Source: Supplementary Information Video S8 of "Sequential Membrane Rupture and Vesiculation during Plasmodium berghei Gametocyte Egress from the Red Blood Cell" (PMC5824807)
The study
The authors use high-speed video, antibody labelling and electron microscopy to study how gametocytes of this rodent malaria parasite leave the host red blood cell. A gametocyte lies inside two membranes, the parasitophorous vacuole membrane and the red blood cell membrane.

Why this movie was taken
It is one of four example recordings of male gametocytes (Male 4), shown alongside recordings of females. Infected mouse blood was diluted 1:100 to activate the gametocytes, and observation began about 2 min later. Activated males are known to produce motile flagellar gametes. Imaging is differential interference contrast (DIC), 100x objective, live and unlabelled, so there are no colour markers. Single grey panel with black side borders, many blood cells in view; no printed clock, label or scale bar. The parasite strain, frame interval and time since activation are not stated for this movie, and many frames are repeats. Which cell is the one of interest is not marked.

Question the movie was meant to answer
What happens, and in what order, to the host cell, the surrounding membranes and the parasite after a male gametocyte is activated?

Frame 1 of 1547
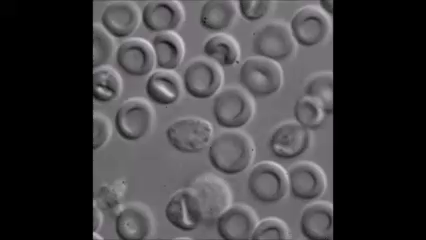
A malaria gametocyte sits inside a mouse red blood cell, wrapped first by the parasitophorous vacuole membrane and then by the host membrane, so a male must breach both before its gametes can swim free. From other work, a temperature drop, a rise in pH and xanthurenic acid in the mosquito gut trigger a calcium- and cGMP-dependent response. The male rounds up, secretes vesicle contents that help break the membranes, replicates its DNA three times and assembles axonemes in its cytoplasm, then releases up to eight flagellated gametes. The recording asks in what order host cell, membranes and parasite change.

Most cells here are apparently uninfected red cells, smooth biconcave discs whose intact membranes make them useful references. The oval, granular cell near the centre is the likeliest gametocyte: it lacks the central dimple, and its coarse granules could include haemozoin, the crystal left from digested haemoglobin. Whether a thin layer of host cytoplasm still surrounds it cannot be resolved. The rounder cell with internal structure to its right is another candidate. Several red cells with bright slits are probably folded or cup-shaped, though some could be infected. No flagella are visible, and a single frame cannot show whether activation is under way.

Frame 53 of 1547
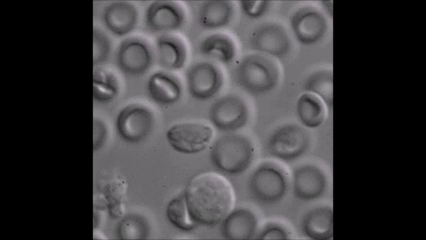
No stage of egress can be identified yet: no membrane opens, no host cell vanishes and no flagella appear. The focal plane moves through the sample, so the changing dimples and rims of the red cells do not report a change in their membranes.

The new focus does reveal a second large granular cell, below the oval one and against a slit-marked red cell. It was a blur before and now shows a round, smooth outline, a finely mottled interior and no dimple. A gametocyte that had rounded up could look like this, but it is already much wider than the red cells around it, so a leukocyte is at least as likely, and neither cell can be sexed or identified from this view. The round cell's shape cannot be timed, because it was out of focus before. The oval cell stays elongated, with dark grains along a smooth outline about as long as a red cell is wide, so it remains a good candidate; its slightly flatter profile and shifted internal texture probably reflect focus or slight tilting rather than activation.

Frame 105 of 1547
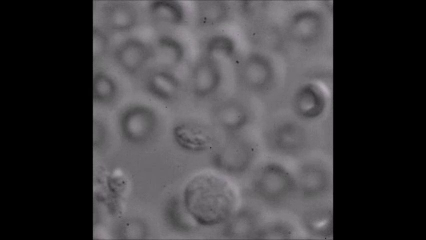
Neither candidate shows any step of egress yet. When the focus briefly returns to the earlier plane, the oval cell still has its elongated outline and coarse granules, so it has not begun to round up. Its smaller, fainter profile now is an optical slice near one surface, not shrinkage, and the fading red cells around it are likewise defocused rather than lysed.

The round cell keeps a sharp rim and mottled interior as the flat discs blur, so it must be a thick, near-spherical body. It is also roughly a third wider than most neighbouring red cells. A sphere that wide probably needs more membrane than a mouse red cell has, which makes a leukocyte more likely than a gametocyte still inside its host. The oval cell therefore stays the better candidate, though its sex and activation remain unproven.

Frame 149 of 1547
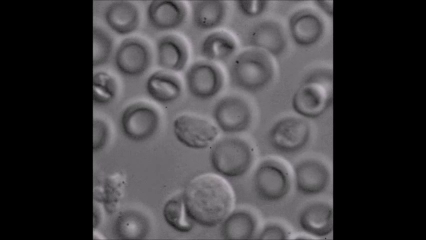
No step of egress is visible: host cells remain in place, no outline opens and no flagellum appears. The red cells regain crisp rims and dimples together as focus returns to their plane, which supports the earlier reading that they were defocused rather than lysed.

The cell to the right of the oval one is also a candidate infected cell. It has a smooth outline about the size of a red cell and an irregular, granular interior instead of a simple dimple, as expected of a parasite inside an intact host. Its internal detail emerges with focus, so it is not evidence of activation, and neither the vacuole membrane nor its sex can be resolved.

The oval cell is still elongated and coarsely granular, and its grains lie within one smooth edge. That edge could be a pale, thinned host cell drawn closely around the parasite or the parasite's own surface; the host rim and vacuole membrane cannot be told apart here. A leukocyte is not excluded, but this cell stays the leading candidate. The large round cell is unchanged and still probably a leukocyte.

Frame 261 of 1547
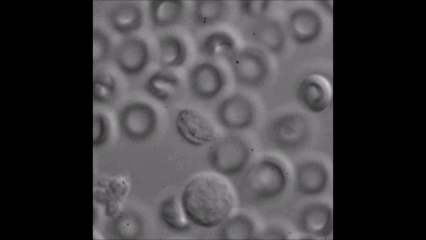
The oval cell turns in the plane and a division appears inside it: its long axis swings from nearly flat to steeply inclined, and a line running along its length begins to set off a narrow band on one flank. The line first shows before the neighbouring discs have fully blurred, and those discs do not turn, so focus alone does not account for it. One reading is a parasite within a closely fitting host, with a host or vacuole remnant beginning to separate at one side. Surface folds, or less securely the axonemes of an activated male, could also make such lines. No beating is seen, no membrane is seen to open and no flagella emerge, so no step of egress can be confirmed. The narrower profile may partly be a different slice through a thick cell, and the cell has not rounded up.

The candidate to its right fades along with the neighbouring discs, so its paler interior is not evidence of haemoglobin loss. The large round cell looks slightly wider and stays sharp, as expected if its equator lies at a different height from the discs; it is still probably a leukocyte. Farther right, two overlapping red cells become one compact, ringed profile, probably by sliding or turning in the fluid.

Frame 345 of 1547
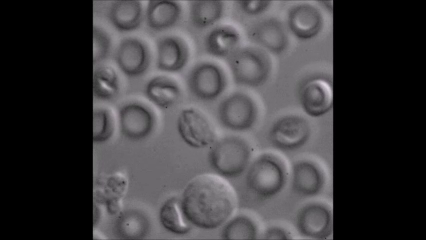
The oval cell goes on turning upright while its lengthwise lines resolve into a single cleft between a broad body and a paler, beaded band on one flank. The cleft keeps the same place on the cell as the focus drifts, so it is more likely a real boundary than a passing slice. It probably separates the parasite from host or vacuole material gathered along one side, although a fold in a single cell could look alike. Nothing beats, no membrane has visibly opened and no gamete has emerged, so no step of egress can be fixed to this interval.

The candidate to its right regains a clear rim, a mottled patch and a bright crescent, so its host membrane still appears intact and its earlier pallor was not haemoglobin loss. The patch is compatible with a parasite, although a distorted dimple could look similar.

The large round cell now shows a few dark central spots, either granules or nuclear detail, which do not settle its identity. The slit-marked red cells probably tilt or flex slightly, without lysing.

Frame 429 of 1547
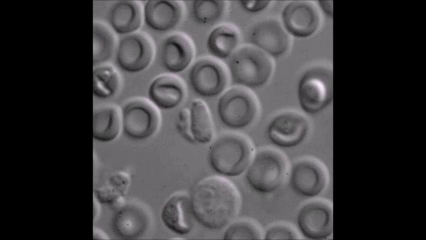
The central cell separates visibly into two parts: a smooth elongated body and a narrower, beaded strip lying beside it. The body is a little over half as broad as the original oval, and body and strip together about match that breadth, so the strip was probably part of the same outline from the start. The cleft widens and the long body swings upright while the neighbouring discs stay in focus, so this is real change. A likely reading is an activated gametocyte whose vacuole membrane and host remnant are collecting as vesicles on one side; in P. falciparum males the vacuole membrane gathers at one side and is expelled there as vesicles [PMC9934914]. Without labels neither membrane can be named, and a folding cell or deforming leukocyte is not excluded. I see no beating and no free gametes.

The candidate to its right keeps an intact rim around a granular patch and crescent, so its host cell has not lysed. The large round cell now shows ring-like internal contours, perhaps a nucleus, which favours a leukocyte. The compact ringed profile farther right broadens again with focus, which weakens my earlier account of red cells sliding.

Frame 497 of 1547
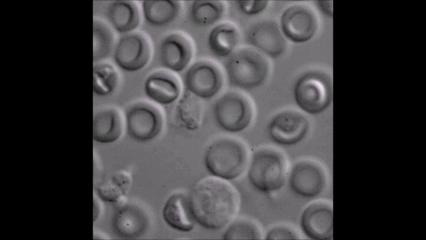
The central cell changes abruptly here, in what is probably the opening of the host cell around it. The beaded strip first swells into a rounded, thin-walled pouch beside the still-smooth body. Between about frames 448 and 469 the pouch loses its edge and fades to a faint veil, and the body's bright rim goes with it, leaving a pale, irregular profile with dark grains, probably haemozoin, along one side and the lower end. Local contrast in the body falls by about a quarter and in the pouch by over a third while the neighbouring discs stay equally crisp, so a field-wide focus shift cannot explain it. Rupture of a swollen host remnant would remove its edge in this way and could let the parasite spring to a new height, which would dull its rim. The membrane itself is not resolved, so host and vacuole rupture cannot be separated, and tilting or settling of the cell could contribute. No gamete is beating.

The candidate to its right keeps its rim and crescent, and dark specks in its patch could be haemozoin. A red cell below it gains a sharper inner contour and a small rim protrusion; folding or an overlapping cell is likelier than a proven opening.

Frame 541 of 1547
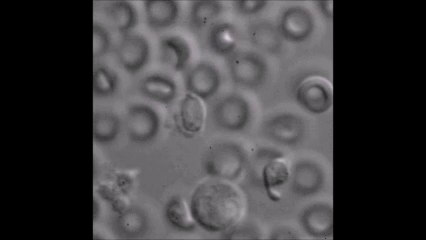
The central cell keeps its body after the abrupt fading. Its smooth rim and a second contour return as the surrounding discs blur, so its pale profile was not wholesale loss of the parasite's contents. Earlier this rim was sharp at the same focus as the discs; now it is sharp only away from them. The cell has therefore probably shifted to another height, as it might when released from a host that held it among the red cells. The beaded strip does not return in its former shape: a thin outer contour and faint material lie along the same flank and lower end instead, which fits torn membrane or, less likely, a fold. The parasite has not rounded up and no flagellum appears.

The red cell with the rim protrusion now fades to an arc, while a compact, granular body with a short, thick projection sharpens over it. This favours an overlapping second cell over host membrane opening. The body could be a distorted infected cell, with haemozoin among its granules, but its blunt projection does not look like a gamete flagellum. The compact ringed red cell also reappears with this focus, as it did before, further weakening the sliding account.

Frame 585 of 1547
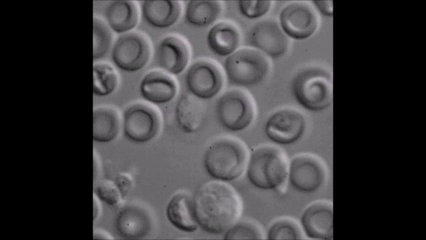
No further step of egress shows here: as focus returns to the red cells, no host membrane is seen opening and no flagellum appears. The central elongated cell loses its smooth contour gradually as the discs sharpen, and again becomes a pale profile with a granular flank. This repeats the shift in level inferred in the last interval: before the abrupt change the cell and the discs were sharp together, and now they are not, so the parasite sits at a new height rather than having emptied. No compact strip reappears beside it.

The red cell beneath the compact granular body regains an almost complete rim, with the second outline crossing it. Two overlapping cells explain this, and the host-opening reading is now very weak.

The red cell at the edge beside the slit-marked one keeps its rim but reveals irregular internal structure next to its bright slit. The slit-marked cell against the large round cell also looks granular inside an intact outline. Both join the crescent-marked cell as possible infected hosts, although folds could look similar and none can be sexed or staged.

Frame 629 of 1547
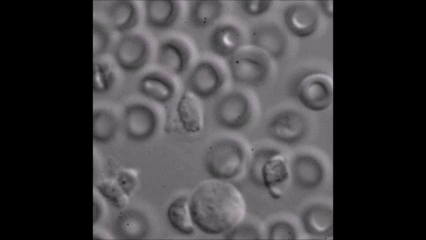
No gamete emerges here, but material left beside the parasite becomes visible. The central elongated cell almost vanishes while the red cell rims are crispest, then returns with a granular, ridged body as they blur. At the start of the recording it was sharp at that same crisp focus, so its level has changed while its contents remain. It is still not rounded. A faint granular veil lies along its lower flank, where the swollen strip had been. Collapsed host or vacuole membrane would lie there after rupture; a clump of platelets or the spread margin of a leukocyte is possible but fits the sequence less well.

The small granular bodies near the edge sharpen at the same level and may be clumped platelets. The compact granular body over the red cell returns with the same short, blunt projection. A lasting, non-beating projection argues against an emerging gamete. The crescent-marked candidate fades with the discs, so its host's integrity cannot be judged here. The large round cell stays whole and smooth-edged.

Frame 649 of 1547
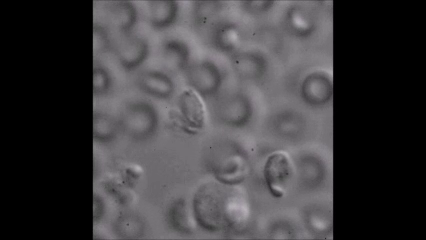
No gamete emerges in this interval; the main gain is a clearer level of the cells lying off the plane of the red cell discs. As those discs blur, the central elongated cell shows a smooth outer edge along one side and a granular oval body within it. This fits a parasite with a thin remnant around it, but also a folded cell. The veil on its other flank resolves into a small rounded body and then short, irregular strands that curve under the lower end. They appear with focus and do not visibly beat, so membrane shreds and vesicles left by the collapsed strip explain them better than flagella; attached platelets remain possible.

The compact granular body now has a smooth oval outline that runs into its blunt projection, so the projection is probably a drawn-out end of the same cell. Its dark granules could be haemozoin, which raises it as a candidate. The red cell beside the large round cell shows a hooked inner contour, probably a deep fold. The large cell's bright patch does not mean swelling or lysis: its own edge stays whole, so the patch is either a focus effect or another cell at a different height.

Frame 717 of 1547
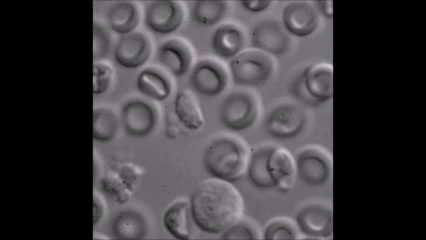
No further step of egress occurs here: the red cells regain crisp, complete rims as focus returns, and no membrane opens or gamete emerges. The central elongated cell stays elongated and granular, so it has not rounded up. The strands along its flank give way to two small, smooth, rounded bodies, each about a quarter of a red cell across. Sealed vesicles formed from ruptured host or vacuole membrane would look like this and would explain why they sit exactly where the strip collapsed; attached platelets are the main alternative. Nothing beats, so flagella are unlikely.

The large round cell loses its bright patch and keeps a whole outline, confirming that the patch was not swelling or lysis. Faint curved lines now cross its mottled interior. A folded leukocyte nucleus would explain them and suit the cell's size; coiled axonemes in an activated male are possible, but DIC without visible movement cannot separate these.

The compact granular body still overlaps a red cell with a nearly complete rim. The crescent-marked candidate again shows its granular patch inside an intact host outline, so it has not escaped.

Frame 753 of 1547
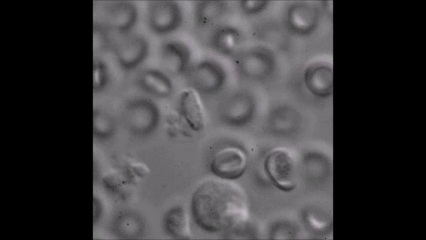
No further step of egress occurs here: no host membrane is seen opening, and no flagellum appears. The cells change together and abruptly as focus leaves the red cell discs, so this is another level of the same cells. The central elongated cell again shows a smooth, narrower outline around a finely granular interior and has not rounded up. The two rounded bodies on its flank sharpen and then soften with the focus, with a little irregular material between them and the parasite. They persist without beating, which suits vesicles or attached platelets better than axonemes.

The compact granular body is now a plausible second infected cell. A smooth, thick rim curves along one side of its speckled interior and continues into the blunt end, as a parasite bordered by remaining host cytoplasm might look, though a folded cell is possible.

The red cell touching the large round one shows a complete small oval with a central slit, while its wider outline blurs. A second, smaller or folded cell lying over it now seems likelier than the deep fold I proposed.

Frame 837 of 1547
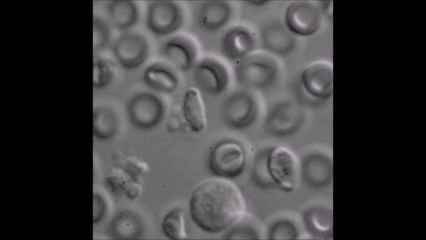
No step of egress occurs here: no host membrane visibly opens and no flagellum appears. Focus first moves farther from the red cell discs and then returns slowly, so most changes are levels through unchanged cells. The central elongated cell now shows a continuous smooth outline around a finely granular interior, with darker grains at both ends. It remains unrounded. A short paired rod appears briefly beside its lower end at the most distant level and gives way to small rounded bodies; without beating, it is more likely a blurred edge of these than axonemes.

The compact granular body closes into a pear-shaped outline around speckled contents, clearly overlapping an intact red cell. Its thick curved rim was therefore probably an optical slice, which weakens my remnant-host reading, though dark haemozoin-like grains keep it a candidate gametocyte.

The oval and slit beside the large round cell now sit almost concentrically within a red cell rim. A deeply cupped single red cell therefore again seems as likely as the overlapping cell I preferred.

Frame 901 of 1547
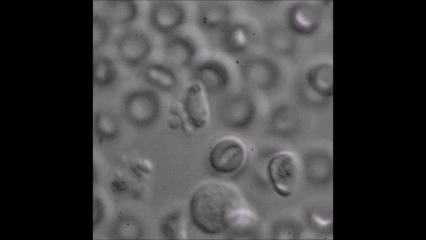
The cells show no further step of egress here: no host membrane opens and no flagellum beats free. Focus leaves the red cell discs quickly and then drifts slowly, so their fading is not haemoglobin loss. The central cell stays elongated through this sweep, with dark grains at both ends. The two rounded bodies on its flank sharpen and appear joined to a short curved strand that runs along the parasite's side to its lower end and does not visibly beat. Membrane vesicles still tethered by a strip of membrane explain this better than gametes; platelets remain possible.

The pear-shaped cell is the more informative second candidate. Its outline becomes more oval, and its dark grains form a patch set off by a paler zone from a smooth, unbroken rim. A parasite with haemozoin inside remaining host cytoplasm would look like this, so I dismissed that reading too firmly last time, though a tilted or folded cell fits too.

The slit-marked cell beside the large round one shows a complete, smooth edge, arguing against lysis. The large cell's bright patch returns with defocus and is again not swelling.

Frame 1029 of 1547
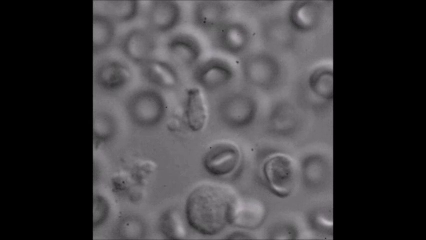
No step of egress is visible: no host membrane opens and no flagellum appears. Focus moves farther from the discs and then partly back, but some cells also truly move. The large round cell's bright patch becomes a separate pale, rounded body at its flank, the overlap between them shrinking as it shifts outward. It is probably an overlapping red cell sliding or tilting, so I was wrong to treat the patch as only a defocus effect of the large cell; a bleb from that cell is less likely.

The slit-marked red cell turns and becomes more oval with its rim unbroken, as a flexible folded or cupped cell would. The central cell returns with a narrow, blunt neck at its grain-bearing end; tilting or bending may explain this, and it has not rounded up.

The pear-shaped candidate keeps its granules inside a smooth rim. The red cell at the edge beside the slit-marked disc above the central cell turns or drifts into fuller view, exposing a dark, irregular interior that could be a parasite or a crumpled dimple.

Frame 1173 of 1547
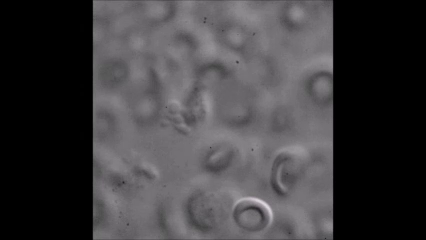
No filament is seen and no host membrane can be shown to open, but the central cell may be starting to stir. Focus moves away from the red cell discs, partly recovers, then moves farther away, so the cell's final fading is not lysis. Toward the end, from about frame 1126, its lower end and inner grains shift more from frame to frame while neighbouring discs do not; the increase is still close to what focus changes caused earlier, so early axoneme movement is only a suggestion. The body remains elongated, and the material on its flank resolves into a cluster of small, smooth, rounded units with a strand to its lower end. These look like membrane vesicles or attached platelets rather than axonemes, and they do not visibly beat.

The pale body beside the large round cell becomes a complete ring with a central dimple. It is therefore a biconcave red cell at another height, and a bleb is now very unlikely.

The pear-shaped candidate drifts slightly and ends as a thick crescent with a faint opposite side. A tilted, cupped cell explains this better than host rupture. Its sharpest dark grain stays put as the cell drifts, so I was probably wrong to count that one as haemozoin: it is likely dust in the optics. The softer mottling still leaves a parasite possible.

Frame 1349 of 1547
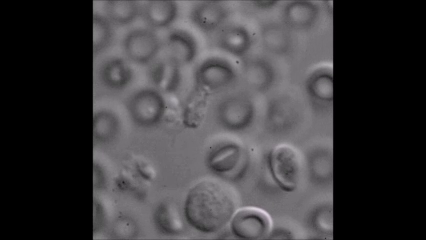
The central cell begins to writhe, the first clear sign that it is an activated male with beating axonemes. Its body bends, narrows and re-broadens from one moment to the next, and its grain-bearing upper end draws out into a narrow, beaded neck. By the middle of the interval its shape changes roughly ten to twenty times more between frames than the neighbouring discs, which stay still, so neither focus nor drift explains it. From about frame 1315 faint, thin filaments flicker at its lower end, present in one frame and gone or redirected in the next; these are probably the first visible flagella. No gamete swims off and no membrane is seen to break now. The rounded bodies stay beside the parasite, so membrane had probably been shed on that flank before the vigorous movement began. The parasite has not rounded up. Crawling leukocytes do not lash like this, which makes that reading unlikely.

The pear-shaped candidate's thick crescent gradually closes into a complete, smooth oval around an irregular, granular patch, so its host was not ruptured and the crescent was a partial slice. A parasite inside an intact host fits, though a crumpled, cupped cell could look similar.

The slit-marked oval beside the large round cell now lies off-centre over a wider, fainter rim, so two overlapping red cells again seem likelier than one deeply cupped cell. The large cell regains its whole edge and shows short, winding internal lines, which suit a leukocyte's nucleus and granules.

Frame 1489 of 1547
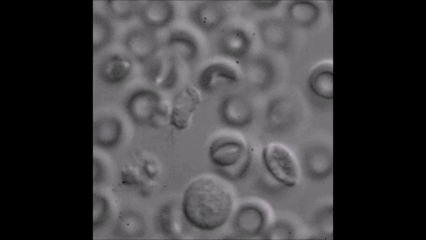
The central male is exflagellating: its body lashes continually and thin filaments come and go at its ends. The body shortens to a rounded, granular lower part with a beaded neck, stretches out broad again and repeats this many times, changing about twenty times more between frames than the neighbouring discs. Fine filaments reach sideways and downward from its lower end, at times sweep out in a loop, and a thin one also shows near the neck; each holds its direction only briefly. Axoneme-driven gametes still attached to the residual body would pull it about in this way. None is seen swimming free. The vesicle-like bodies on its flank are shaken and shifted but stay close, between the parasite and a red cell. No membrane is seen breaking, and no host rim surrounds the parasite.

The red cell beside the neck becomes an open crescent with a notch, probably tilting or folding, possibly tugged by the central cell. The pear-shaped candidate turns into a spindle-like profile with its granular contents still enclosed, arguing against egress there. The large round cell remains whole.

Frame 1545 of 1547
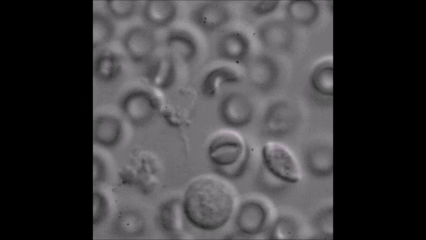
The male goes on exflagellating, and its flagella are now at their clearest: thin, flexible filaments project from its grain-bearing lower end and repeatedly change direction. They reach far out to the side and downward, sweep toward the opposite side, and finally one trails as a wavy thread whose visible part is about three quarters of a red cell diameter long. Retraction fibres of a leukocyte would stay anchored, so these are probably axoneme-driven male gametes, still attached because none is seen swimming off. The body is pulled into a deep notch, recovers its width, then flattens to a pale outline with the grains gathered at the end that bears the filaments. Focus may add to that fading, as may the loss of cytoplasm and axonemes from the residual body.

That end meets the vesicle-like bodies and the red cell behind them, so gametes or residual body may be sticking to that cell. Male gametes are known to contact surrounding red cells in exflagellation centres [PMC6766862]. No red cell rim surrounds the parasite, so its host had opened before this, but neither membrane's rupture can be identified with certainty and their order stays unresolved. The spindle-shaped candidate remains enclosed.

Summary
An activated male *Plasmodium* gametocyte must open its vacuole membrane and host red cell before its gametes swim free; other work finds that the vacuole membrane goes first [PMC7349110]. Only frame numbers are available as times, and shifting focus produced many apparent changes. At frame 1 the central granular cell is a single smooth oval, about as long as a red cell is wide. It turns upright while a lengthwise cleft appears (from about 172) and separates a slender body from a beaded strip (391–442); together they match the oval's first breadth. The strip swells, then loses its edge between about 448 and 469 while neighbouring discs stay sharp, probably as host membrane gives way. Afterwards the body lies at a different focal height, and veil, strands and then small rounded bodies occupy the strip's flank (629–1173). The body may stir from about 1126, clearly writhes by about 1200 and lashes vigorously after 1260. Faint filaments show from about 1315 and sweep strongly by 1500–1545. No gamete is seen swimming away. Neighbouring red cells mostly remain intact.

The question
The movie answers partly. In one male it shows this order: material separates along one side of the parasite, that material abruptly collapses (448–469), vesicle-like bodies remain there, the body begins to writhe several hundred frames later (about 1126–1200), and attached filaments beat (from about 1315 to the end). Membrane loss on one flank therefore probably preceded visible beating. The collapse is the best candidate for rupture of the host cell, but no membrane is resolved. The vacuole membrane is never distinguished from the host membrane, so their order stays unresolved, and some host membrane could have persisted until beating began. Host swelling was not clearly seen beyond the strip, and the parasite never rounded up. The beating and filaments, rather than any membrane event, identify this cell as the male.

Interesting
1. The shed material stays on one side, passing from strip to pouch, veil, strands and small rounded bodies (391–1173). Membrane may be discarded through one opening and reseal as vesicles; in P. falciparum males, vacuole membrane gathers at one side and is expelled there as vesicles [PMC9934914]. Confidence is moderate for one-sided shedding and low for which membrane, because focus changes and platelets could mimic part of it. Fixed-focus imaging with labelled host and vacuole membranes, backed by electron microscopy, would test it.

2. Movement builds gradually: the cell's change between frames rises about twentyfold, from its quiet level before 1126 to that after 1350, while neighbouring cells stay flat. Axonemes may start beating inside the body before flagella project, or be recruited one after another. Confidence is moderate for the gradual rise, low for the cause. Faster fixed-focus imaging with labelled axonemes, and males with immotile axonemes as controls, would test it.

3. Red cells beside the active male become notched or crescent-shaped (1489–1545), and one is touched by the vesicle-like bodies and granular end. Gametes or the residual body may adhere to and tug red cells, as in exflagellation centres [PMC6766862]. Confidence is low, since tilting explains much of it. Tracking cell displacement against flagellar beating would test it.

